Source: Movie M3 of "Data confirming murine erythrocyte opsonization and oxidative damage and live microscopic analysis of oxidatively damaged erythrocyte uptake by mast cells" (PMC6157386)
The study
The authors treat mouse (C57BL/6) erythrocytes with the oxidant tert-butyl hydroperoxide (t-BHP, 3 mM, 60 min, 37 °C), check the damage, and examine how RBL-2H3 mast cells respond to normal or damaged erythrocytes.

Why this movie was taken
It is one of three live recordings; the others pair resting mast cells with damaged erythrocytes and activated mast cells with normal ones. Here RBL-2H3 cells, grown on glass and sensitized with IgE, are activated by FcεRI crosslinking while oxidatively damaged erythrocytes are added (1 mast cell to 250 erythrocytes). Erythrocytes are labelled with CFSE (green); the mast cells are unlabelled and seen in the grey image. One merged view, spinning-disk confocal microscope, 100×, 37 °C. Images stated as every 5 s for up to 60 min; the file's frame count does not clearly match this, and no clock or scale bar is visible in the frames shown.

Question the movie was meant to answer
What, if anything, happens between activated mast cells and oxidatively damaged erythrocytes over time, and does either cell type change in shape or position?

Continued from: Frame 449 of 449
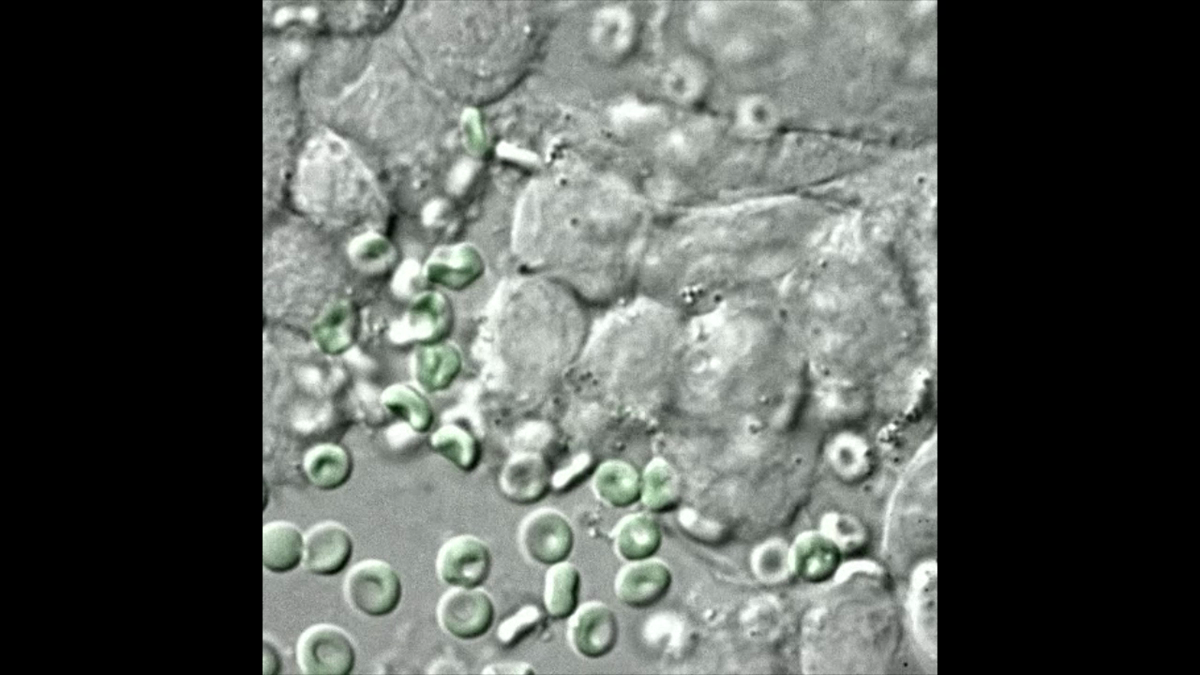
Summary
Mast cells sensitized through FcεRI stay anchored while their margins fold, round up and relax, probably through cortical actin. Damaged erythrocytes have no motility of their own, so they settle, tilt and are jostled. The 449 frames contain about 360 distinct images, roughly one in five being a repeat. That is about 30 min at 5 s per image, or 60 min if the stated duration is right, so events are best placed by frame. By frame 68 more erythrocytes have reached the gaps and margins, and by frames 159–274 they form a loose column beside the central cluster. Many contacts break and re-form, but some last. Two erythrocytes at the cluster's lower margin remain from frame 68 to 449. Two others become engaged at the lower mast cell (from frames 124 and 151) and lose their recognizable outlines by frame 274. The cluster's crisp outlines become more textured and less distinct, through flattening, focus change or both.

Abrupt CFSE changes in single cells fit tilt or movement through the confocal plane. Beneath them runs a uniform fade: still discs on glass fall to about half by frame 143 and a quarter by frame 449. Bleaching or slow dye loss could cause this. Normal erythrocytes in the companion movie do not fade over a similar number of images, but exposure and display settings are unknown and some pixels are saturated. Gross lysis is not evident.

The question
This movie answers the question partly. Activated mast cells and damaged erythrocytes touch, some briefly and others for most of the recording, but no whole-cell engulfment or mast cell migration is demonstrated. Mast cells reshape their margins (the left group's squarish cell, frames 143–449). Erythrocytes alternate between disc, cup and folded views; one beside the left group crumples and reopens (frames 103–274), then stays creased from about frame 305. Tilt and true bending cannot be fully separated. In the companion movies, resting mast cells with damaged erythrocytes also change shape, one drawing in its processes and rounding, and activated mast cells with normal erythrocytes spread and are crowded by them, again without evident engulfment. Margin remodelling and lasting contact therefore cannot be assigned to activation or oxidation from one field each. Erythrocytes on bare glass also stay put. Degranulation, fragment uptake and events outside the plane remain unresolved.

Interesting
First, the lower mast cell is the best candidate for active engagement. A labelled disc at its left margin loses its CFSE signal between frames 145 and 151 while its ring stays bright, then becomes a dome against the cell. A dumbbell-shaped erythrocyte at its upper margin (frames 105–230) gives way to an arc and then, by frame 325, a rounded, erythrocyte-sized patch inside the outline. Lifting or covering by a ruffle is plausible; engulfment is a guess. Brain endothelial cells showed only a trend toward engulfing 3 mM t-BHP-treated erythrocytes by 3 h, with the maximum at 24 h (PMC6135875), so this movie may be too short. Z-stacks with a mast cell membrane dye and a pH-sensitive erythrocyte dye would test it.

Second, one of the two erythrocytes held at the cluster's lower margin is joined to a CFSE-positive patch by a thin thread (clearest at frames 57–89), and its top tapers toward the mast cells. This suggests a real tether, with moderate confidence. In the endothelial study, 3 mM t-BHP also raised erythrocyte adhesion, and over 90% of erythrocytes treated with 0.3 mM exposed phosphatidylserine (PMC6135875). Gentle flow and annexin V blocking would test the link. The patch could be shed vesicles stuck to, or taken up by, the mast cell; confidence in uptake is low. Similar CFSE-positive debris lies on the glass with resting mast cells, so making it does not require activation.

Third, a dumbbell-shaped erythrocyte on the glass stays sharp yet shows no CFSE above background from frame 1 to 449, beside labelled neighbours. Poor labelling or earlier dye loss explains this better than focus. Haemoglobin absorbance and a second membrane dye would distinguish them.

